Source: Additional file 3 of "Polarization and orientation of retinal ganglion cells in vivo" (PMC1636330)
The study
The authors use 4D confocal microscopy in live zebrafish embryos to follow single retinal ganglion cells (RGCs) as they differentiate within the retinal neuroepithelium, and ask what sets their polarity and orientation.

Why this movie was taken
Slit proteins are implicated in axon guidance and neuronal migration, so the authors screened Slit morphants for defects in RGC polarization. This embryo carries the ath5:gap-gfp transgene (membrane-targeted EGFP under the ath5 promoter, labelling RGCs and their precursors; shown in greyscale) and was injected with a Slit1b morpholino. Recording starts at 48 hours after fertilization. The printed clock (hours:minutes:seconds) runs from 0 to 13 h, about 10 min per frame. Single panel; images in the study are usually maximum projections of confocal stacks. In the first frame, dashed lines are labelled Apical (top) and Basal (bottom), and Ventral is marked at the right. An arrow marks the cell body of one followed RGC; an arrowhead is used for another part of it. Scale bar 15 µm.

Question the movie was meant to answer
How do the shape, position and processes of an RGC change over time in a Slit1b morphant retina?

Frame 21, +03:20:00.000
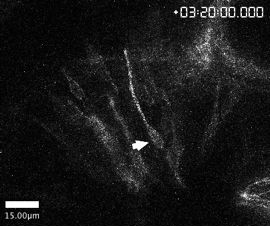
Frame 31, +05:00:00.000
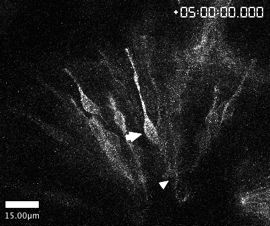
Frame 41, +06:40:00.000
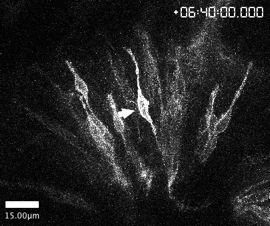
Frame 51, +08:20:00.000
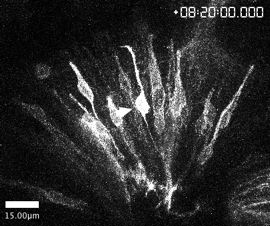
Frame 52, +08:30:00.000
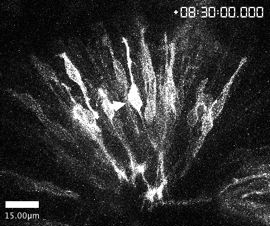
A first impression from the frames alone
Apical attachments persist to the end of the 13 h recording. The followed cell's process is continuous to the margin from 01:50 and still appears so near the end, though crowding makes tracing less certain after about 11:50. Many neighbours also stay strung apically at 13:00. In the study's uninjected movie two RGCs released within about four hours. Slit1b might promote apical release directly, or maturation might just be slow (inference). One embryo, later stage and a different region prevent attribution.

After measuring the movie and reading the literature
Slit1b-morphant ganglion cells keep their apical process
In one zebrafish retina with Slit1b knocked down, the followed young ganglion cell grows an axon but keeps its long process reaching the outer part of the retina until the 13-hour recording ends, a delay the authors themselves report, plotting what is evidently this same cell.

Three things cannot be tested in this movie: whether a junction persists, whether loss of Slit1b is the cause, and how many of the crowded cells hold on. There is one embryo, no junction marker and no stage-matched uninjected movie.

Differentiating retinal ganglion cells normally let go of the apical surface and draw the process back. Here the followed cell does not. In 1 of 1 traced cell the process runs unbroken from frame 12 to 79, its tip stays within about 6 um of the margin drawn at the start, and it ends at or slightly beyond that margin once a field jump at frame 51/52 is removed. The cell body instead climbs about 18 um. Two isolated neighbours keep apical tips by eye from 04:50 to the end. The same kind of tracker does see retraction where it happens: in 2 of 2 marked cells of Additional file 2, by about 15 um and 32 um.

Several results count against a stronger claim. The tip sits 2-6 um below the drawn line in mid-movie and carries twigs. Process and soma cannot be linked securely from about frame 65. A template follower failed its control, so its neighbour traces were dropped, and the ridge tracker also stuck to other cells in some control frames. Crowding can therefore imitate persistence.

The paper reports the finding. It describes a significant delay in apical retraction in Slit1b morphants, cites this movie, and plots what is evidently this cell for over 8 h. It adds counts: 26 of 32 morphant cells start the axon before retraction, against 7 of 44 wild-type cells. Six of 32 do not fit. Par3 stays at the border in another morphant cell, and sections at 72 and 96 hpf go with a temporary delay. The paper's 4.0 +/- 2.3 h for wild type runs from onset to completion of retraction, so the reader's comparison with 13 h is not like for like.

A retraction-specific delay is better supported than general slowness, because axons form meanwhile and Slit1a morphants look normal. Small heads and eyes keep the rival open. A later paper on Slit1b-Robo3 and N-cadherin appears to follow this up, but I saw only its citation.

What is left as new is a few more hours of retention and tip twigs in one cell. Timing birth to release in matched wild-type and slit1b mutant retinas, with a junction marker, would settle the rest.

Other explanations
1) General delay or morpholino toxicity. FOR: small head and eyes, late layer formation. AGAINST: axons form while retraction lags; Slit1a morphants look normal outside; doses chosen to spare cell survival. 0.25-0.3.
2) Late-born or ventral RGCs normally release later. FOR: wild-type movies start at 32 hpf, this one at 48; no matched movie. AGAINST: wild-type axon timing was scored to about 54 hpf (Fig 2d). 0.1-0.15.
3) Tip already freed but not withdrawn. FOR: tip 2-6 um below the earlier line and twigs. AGAINST: returns to margin level; Par3 at the border in a different cell. 0.15; membrane GFP cannot decide.
4) Identity swap late in the movie. FOR: somata merge from about frame 65; trackers can jump to other cells. AGAINST: the bright process is continuous by eye frame to frame. 0.1-0.15; before frame 65 (10:40) it is unlikely.
5) Drift or brightness artefact: jump at frame 51/52, rising saturation; cannot make a continuous process. Under 0.03.

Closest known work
Nearest opened: PMC1636330, the source paper. Same finding, same movie, with population counts and an apical marker; left as new is only about 5 further hours of retention in one cell and the tip twigs.
PMC4823885 (passages opened): apical detachment and retraction in otherwise normal zebrafish RGCs, with cilia; passages found do not test Slit.
PMC5767219 (opened by keyword): no match for Slit1b, Robo3 or N-cadherin.
Not opened: Wong et al. 2012 J Neurosci, 'Slit1b-Robo3 signaling and N-Cadherin regulate apical process retraction in developing retinal ganglion cells', seen only as a reference in PMC4823885 and not returned by search; by title it covers the proposed mechanism. PMC5653239 and PMC7892903: openings only, delamination elsewhere.

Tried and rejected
Arrow-seeded tracker lost the cell from frame 63 and in some earlier frames; replaced. Template follower for neighbours rejected because it missed retraction in both control cells. Apical ridge counts rejected as proof of persistence. S2 arrowhead matching has mismatches at frames 65 and 92, so the ridge tracker was run there too. S7 unusable for this test. Reader's '4 h against 13 h' rejected: different starting events. A guessed paper id was not in the open collection.

